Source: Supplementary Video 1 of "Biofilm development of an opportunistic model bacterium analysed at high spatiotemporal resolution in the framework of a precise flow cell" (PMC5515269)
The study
The authors build a flow cell whose channel widens hyperbolically, so flow velocity falls linearly along its centreline, and film Pseudomonas putida biofilms on its glass coverslip by confocal microscopy at four flow rates.

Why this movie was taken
It is the full time course at the lowest flow rate, 0.1 ml/h per inlet, in M9 medium at 24 °C. P. putida OUS82 expresses GFP constitutively (green marks the bacteria). The movie is a collage of 36 fields, each a maximum projection of 12 planes 0.78 µm apart, about 213 µm wide. Columns are positions 1 (right, upstream) to 12 (left, downstream); rows a, b, c are adjacent areas across the channel. Flow runs right to left. Imaging cycles were about 10 min apart; the printed clock runs from 0 h 06 min to 8 h 20 min. Time zero is the start of static inoculation; medium flow starts at 30 min. Scale bar 100 µm.

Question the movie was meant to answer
How do the amount and arrangement of bacteria on the surface change over time, and do they differ between positions along the channel?

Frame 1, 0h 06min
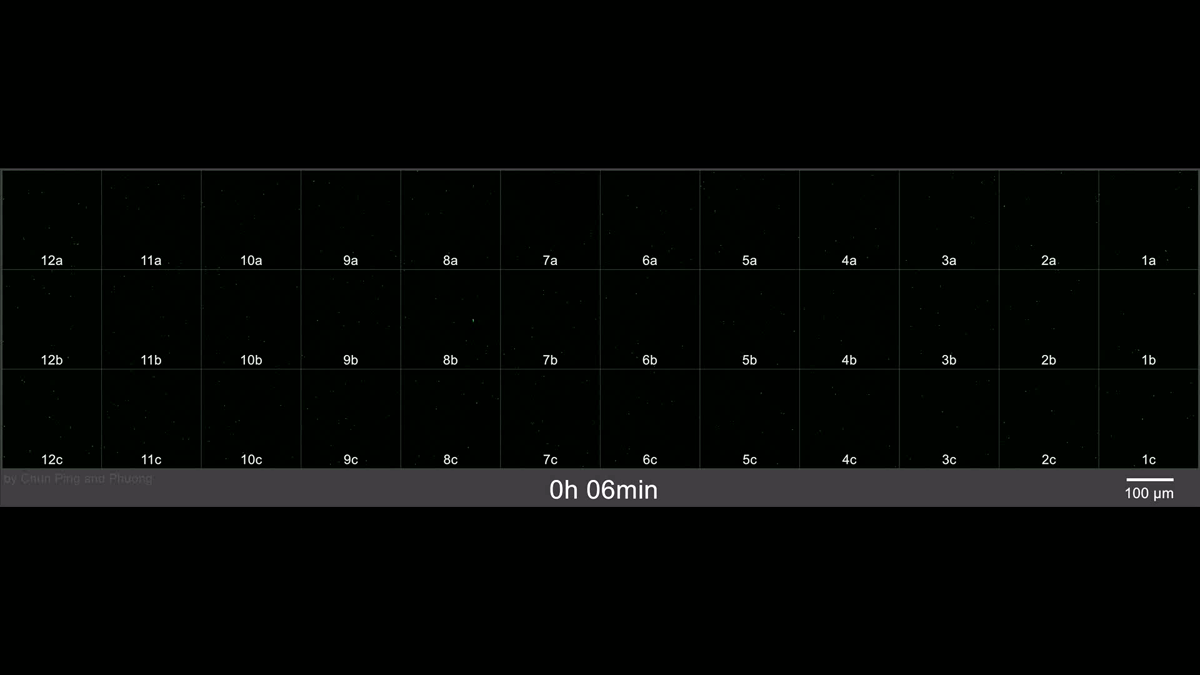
Pseudomonas putida is a rod-shaped soil bacterium with polar flagella that can swim to a surface, settle and build a biofilm there. From other work, its first contacts are reversible. Firmer attachment depends on the large surface adhesin LapA, which is kept on the outer membrane when cyclic-di-GMP is high and cut free by the protease LapG when it falls, for example on starvation. The settled population then reflects a balance of arrival, division, movement and detachment. Flow acts on several of these at once: it brings carbon and oxygen, washes away loose cells and applies shear. Because the channel widens, velocity drops from position 1 to position 12, so the experiment asks whether that balance differs along one coverslip.

At 6 min the system is still in static inoculation, and colonisation has barely begun. Constitutive GFP marks only scattered, faint single cells, roughly a handful to a dozen per field in the close-up, with bare glass between them and no microcolonies. No clear upstream–downstream difference is evident, as expected before flow starts, though cells this dim are hard to count. The projection spans about 9 µm, so some may be swimming near the glass rather than attached.

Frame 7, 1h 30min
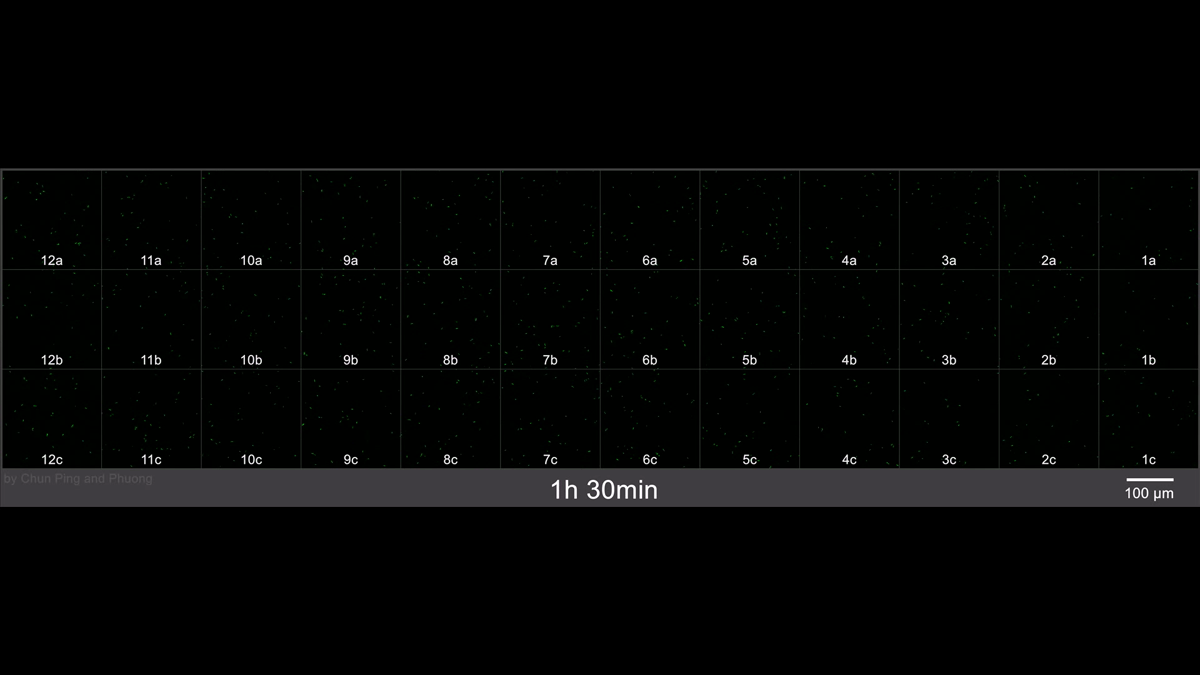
The settlers are now an attached founder population that stays put under flow and has begun to grow, but has not yet built colonies. Visible cells roughly doubled during static inoculation. About seven in ten of those seen at 0 h 30 min are still in place at 1 h, after medium flow has started, as are about six in ten of those seen at 6 min. From 1 h to 1 h 30 min about nine in ten hold position while becoming brighter and slightly larger. Shear at this low flow is therefore not stripping most of them off, consistent with firm adhesion, probably through LapA.

Because GFP is constitutive, the brightening need not mean a gene switched on. More likely, fresh carbon and oxygen are letting cells enlarge, make more GFP and mature it, and perhaps begin dividing. Some of the apparent rise in number may be dim cells becoming detectable.

Cells remain scattered singly or in occasional close pairs. Position 1 already has only about 60% as many as the middle positions. That shortfall was present before flow began, and its cells survived the start of flow as well as cells elsewhere, so it reflects sparser settlement rather than washing off.

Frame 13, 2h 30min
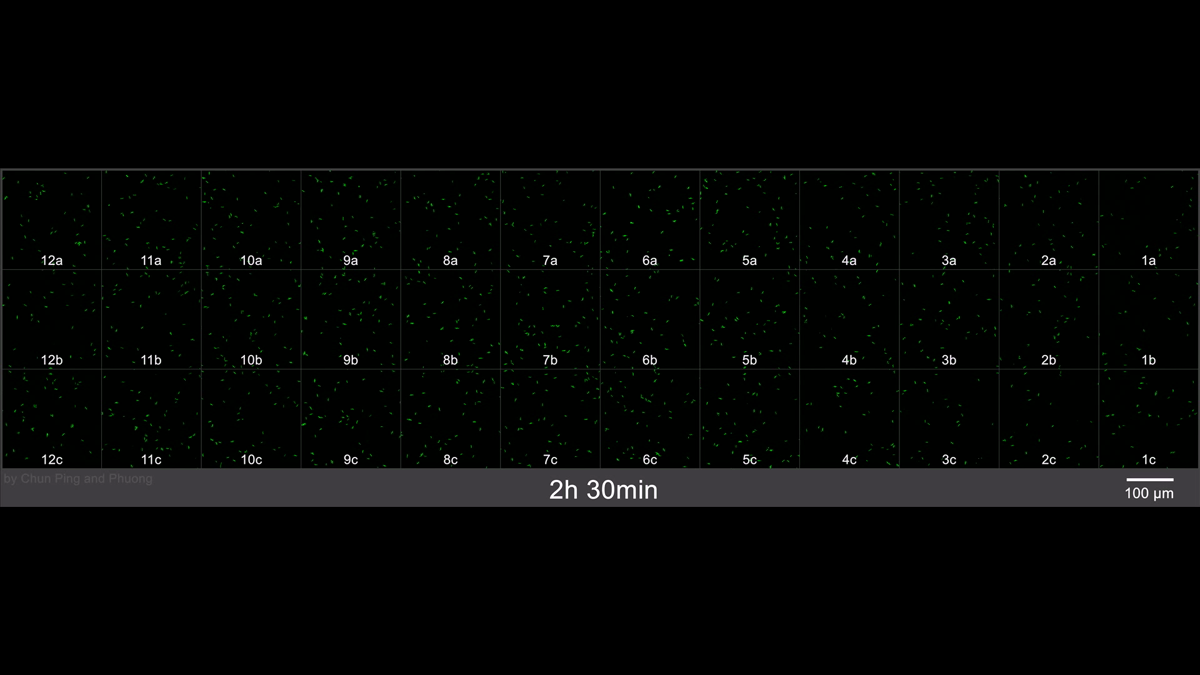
The founders are now growing in place, adding biomass mainly by enlarging where they attached rather than by recruiting newcomers. Across the channel more than nine in ten GFP-marked cells keep their 1 h 30 min positions while brightening steadily and becoming longer, clearer rods. This is what cells leaving lag phase would do: rebuild ribosomes, lengthen, and accumulate GFP faster than growth dilutes it. Total signal nearly triples in the hour, faster than this species is likely to divide, so brighter cells must account for part of the gain. Better oxygen supply may also help GFP mature. Some elongated marks and close pairs, as in 7b and 6b, may be dividing cells or daughters still together, but separation is not resolved, and dim cells crossing the detection limit could also raise the apparent count. No microcolonies are evident.

The difference along the channel persists: position 1, most clearly 1a and 1b, has fewer and dimmer cells than the middle positions. Because that shortfall predates flow, sparse settlement at inoculation explains it better than poor retention in faster flow. I see no wave of detachment there.

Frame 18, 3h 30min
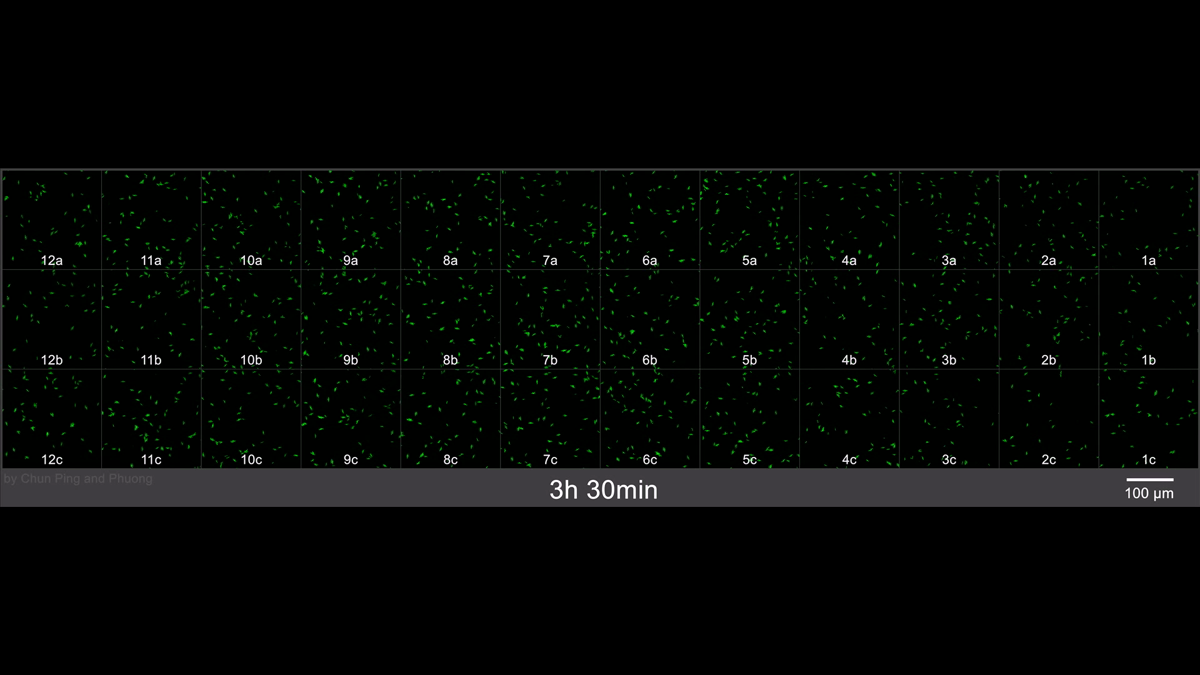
The attached founders keep building biomass in place, and growth is now reinforcing the pattern laid down at inoculation. In 7a and 7b nearly every GFP-marked cell can be followed at the same spot, including the close group in 7b and the short row in 6c, while its mark becomes brighter and broader. Brightening is modest until about 3 h, then more obvious by 3 h 20 min, although that step also spans a longer gap.

Stable GFP should be diluted as cells grow, so some broader marks are probably two daughters lying together, but brighter cells also look wider and I cannot resolve division. Few newcomers are needed to explain the gain, and discrete microcolonies are still absent.

Position 1 remains sparse, yet its cells brighten too, which suggests fewer founders rather than failed growth. Position 12 also looks somewhat dimmer than the middle, so a simple effect of fast upstream flow now seems less likely; uneven seeding or focus remains possible.

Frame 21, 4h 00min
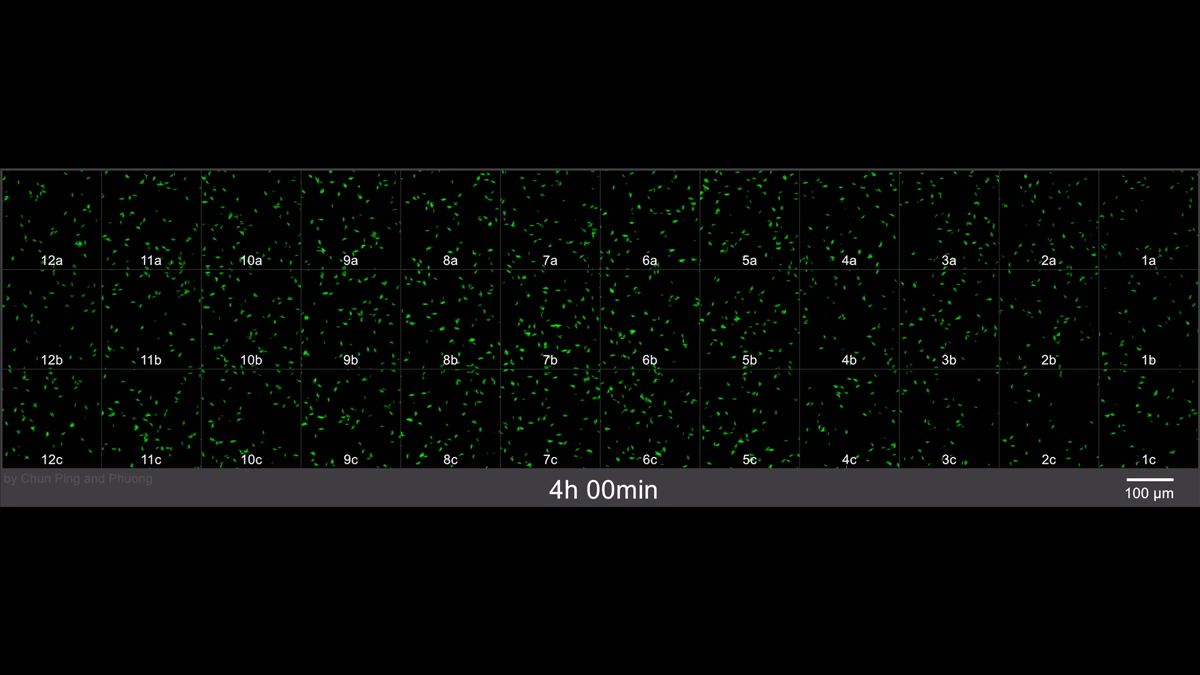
Growth continues to build small resident groups at the founders' sites, with little sign of turnover. In 7b, 7c and 6c almost every GFP mark keeps its place and orientation across the half hour, while becoming brighter and fuller in gradual steps. The elongated group in 7b and the row in 6c thicken without shifting, so division products are probably staying beside their parents. Daughters that swim off or wash away between cycles would be missed, however.

Many marks now span roughly 8–10 µm, against about 2–4 µm for a typical P. putida rod, so my 2 h 30 min reading of them as single lengthening rods was too firm: many may hold several cells, though blur exaggerates their size.

Bare glass between sites is not filling in, so recruitment and surface spreading remain minor. Brightening occurs along the whole channel, but positions 1 and 12 still lag behind the middle. With so little biomass, nutrient depletion downstream seems an unlikely cause.

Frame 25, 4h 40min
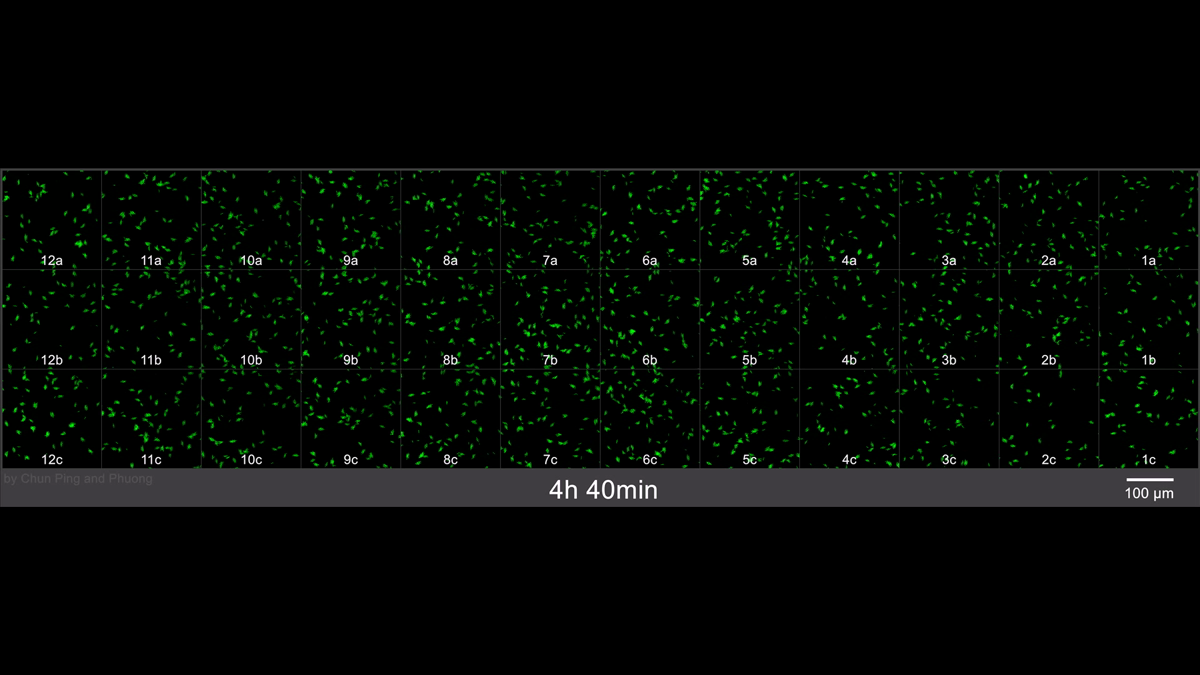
The attached groups are still growing where they sit, but the gain now shows more as spread than as brightness. Between 4 h 00 and 4 h 40 min nearly every GFP mark in 6b, 6c and 7b can be matched one to one. The cluster in upper 6c and the elongated group in 6b look fuller, while peak brightness only wavers. One explanation is that GFP synthesis has come roughly into balance with dilution by growth, so added biomass appears as area, with daughters probably lying side by side on the glass. A slight loss of focus would also broaden and dim the marks, so I hold this loosely.

The change is modest, as expected if 40 min is less than one doubling; P. putida in minimal medium often needs an hour or more near this temperature. I see no clear detachment or filling of bare glass. Position 1 cells are now easier to see, yet remain sparse, which again points to fewer founders rather than stalled growth.

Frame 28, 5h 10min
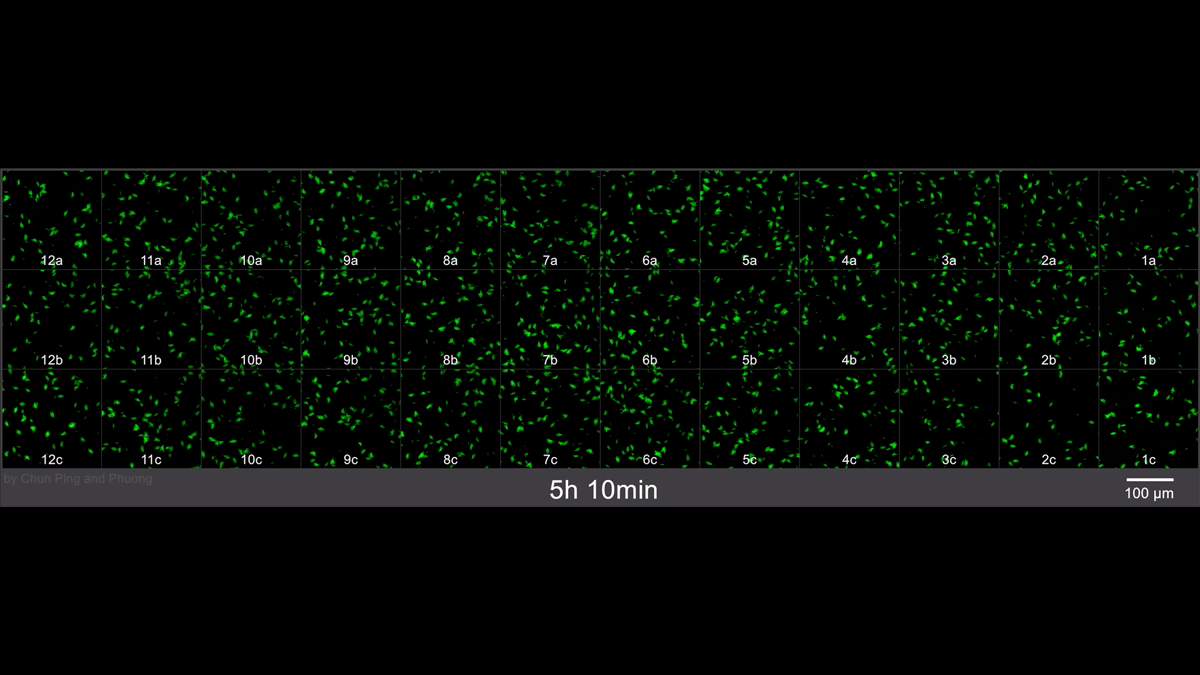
The resident groups are still expanding where they were founded, and recruitment still adds little that I can detect. Across the half hour, nearly every GFP mark in 6b, 7b and 7c keeps its place and becomes slightly fuller. The diagonal row in 6c also looks more filled in, probably because daughters are being added beside their parents and closing the narrow gaps between neighbouring groups. Larger stretches of bare glass, as in the middle of 7c, stay open, so cells are not spreading far from their founders.

Many marks are also somewhat brighter by 5 h 00 min and stay similar at 5 h 10 min. That weakens my 4 h 40 min suggestion that GFP synthesis and dilution had come into balance; the earlier plateau may have been focus variation, or cells stacking within the projection may now add signal.

Groups at both ends of the channel continue to grow, with position 1 still sparse. Founder number therefore still explains the pattern better than a local growth limit.

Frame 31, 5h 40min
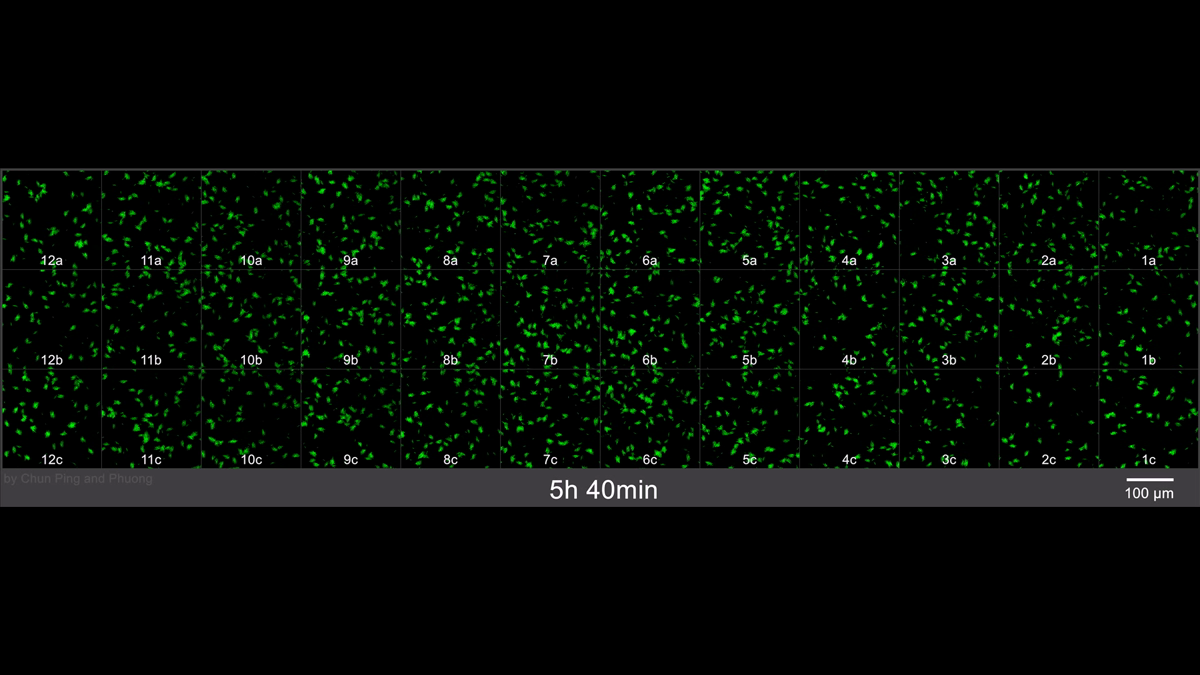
The resident groups continue to grow at their founding sites, gradually and with no burst or loss. Across this half hour nearly every established GFP mark keeps its place while total signal rises by about a quarter, including a further gain in the last 10 min. Several of the larger marks, as in lower 6b and upper 7c, have ragged, lobed outlines rather than rod shapes. This is what a few daughters lying at different angles would produce, so it supports growth by division in place, although single cells remain unresolved.

Meanwhile a second, scattered population is building up between the groups. Faint specks roughly double in number across much of the channel, as in 7c and 2b, and about nine in ten stay put from one cycle to the next, so they are attached rather than swimming past. They are probably newly arrived cells or daughters that moved off and resettled, though some could be dim residents crossing the detection limit. They add little biomass yet.

Position 1 remains sparse while its groups persist, so the difference along the channel still looks inherited from founder number.

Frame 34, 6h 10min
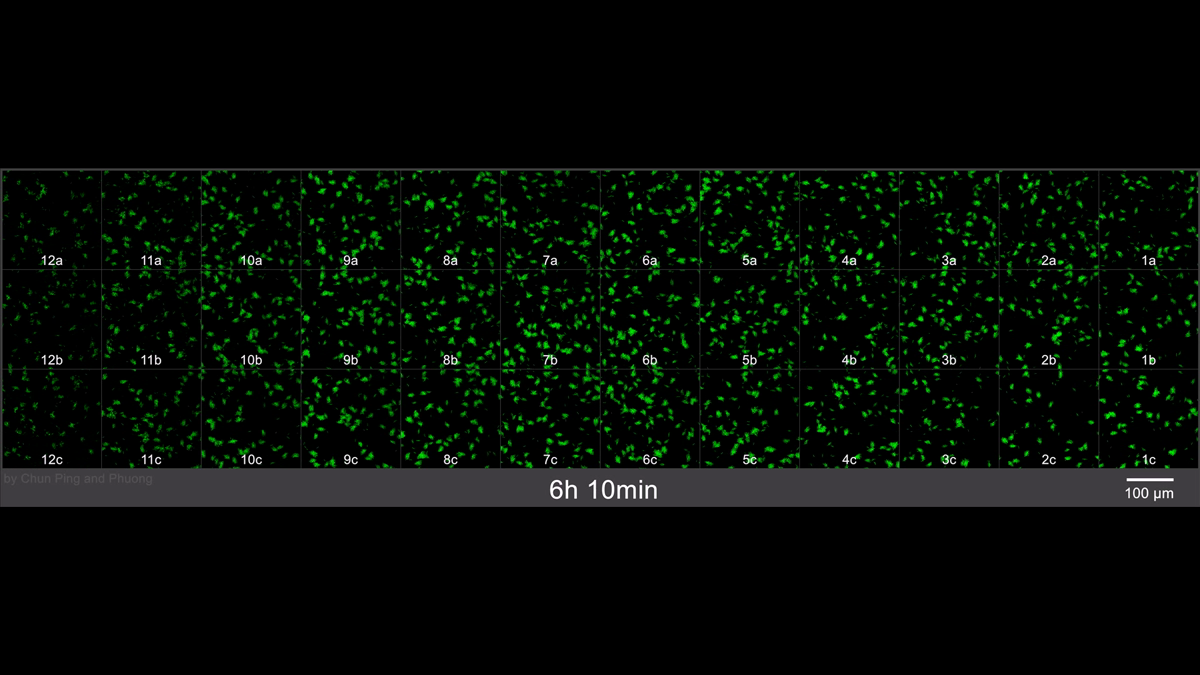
The biofilm has apparently begun to disperse, starting at the slow, downstream end. Until about 6 h its groups held their sites, with only slight dimming in position 12. Within the last 10 min, most groups there became faint clusters of specks at their old sites. Position 11 shows the same fragmentation more weakly, while groups from the middle to position 1 stay intact or grow slightly fuller.

Shear is lowest at position 12, so simple stripping by flow is unlikely. More probably cells are releasing actively: in P. putida, starvation lowers cyclic-di-GMP and lets LapG cut LapA, freeing them. Upstream cells may have drawn down carbon or oxygen, so my 4 h 00 min dismissal of downstream depletion was probably too quick.

Focus drift could dim these fields, but would blur groups rather than break them up. Low oxygen could also limit GFP maturation, although existing GFP should not fade this fast. I cannot see cells leaving.

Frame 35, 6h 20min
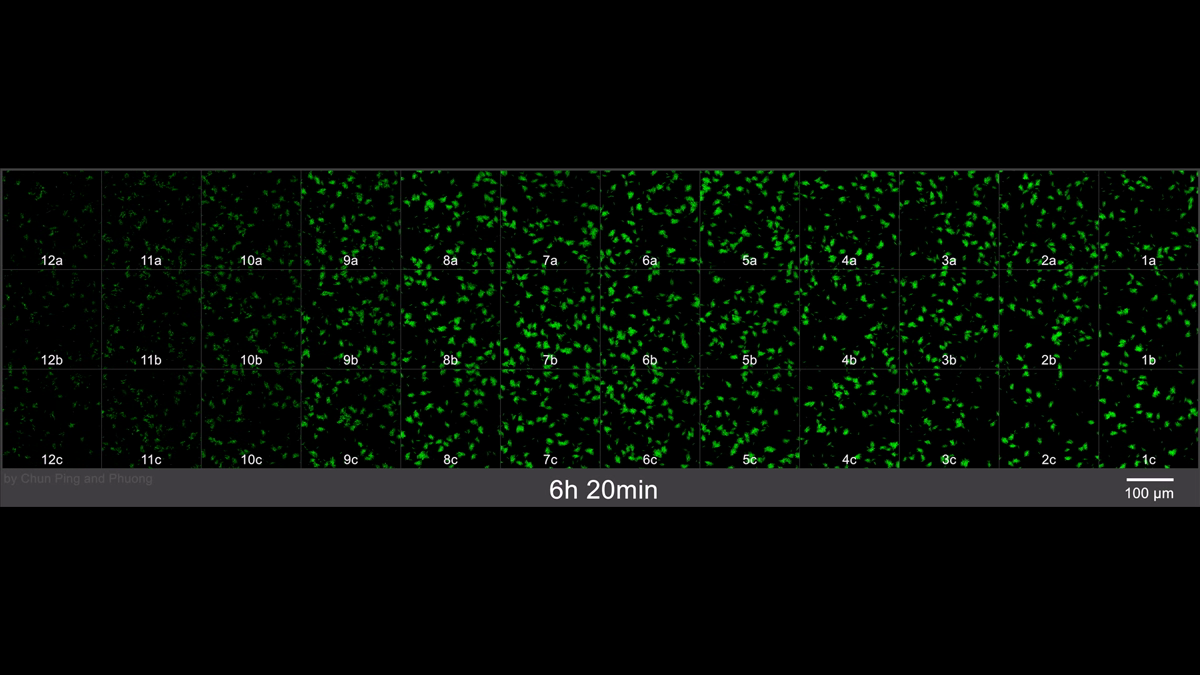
The loss is advancing upstream, against the flow, by one to two positions in 10 minutes. Position 10 has lost nearly half its signal, position 11 has broken into dim specks as position 12 did before it, and position 12 is fainter still. Position 9 has dimmed by about a sixth, while groups from position 8 to position 1 hold or grow slightly fuller.

A pulse carried by the medium would spread downstream, so each position is more likely crossing a shared threshold in turn. As total biomass grows, cells upstream probably consume more oxygen or carbon, and the depleted zone extends toward the inlet. That fits starvation-triggered LapA release, though neither molecule is visible here. A secreted product that accumulates along the channel would also be highest downstream and could give the same order.

In 10b, groups keep their sites and rough outlines while becoming dimmer and patchier, including the loop-shaped one, so they thin in place rather than shear off whole. Because the remnants are also dim, my 6 h 10 min dismissal of falling GFP fluorescence per cell was too firm; it may act alongside cell loss.

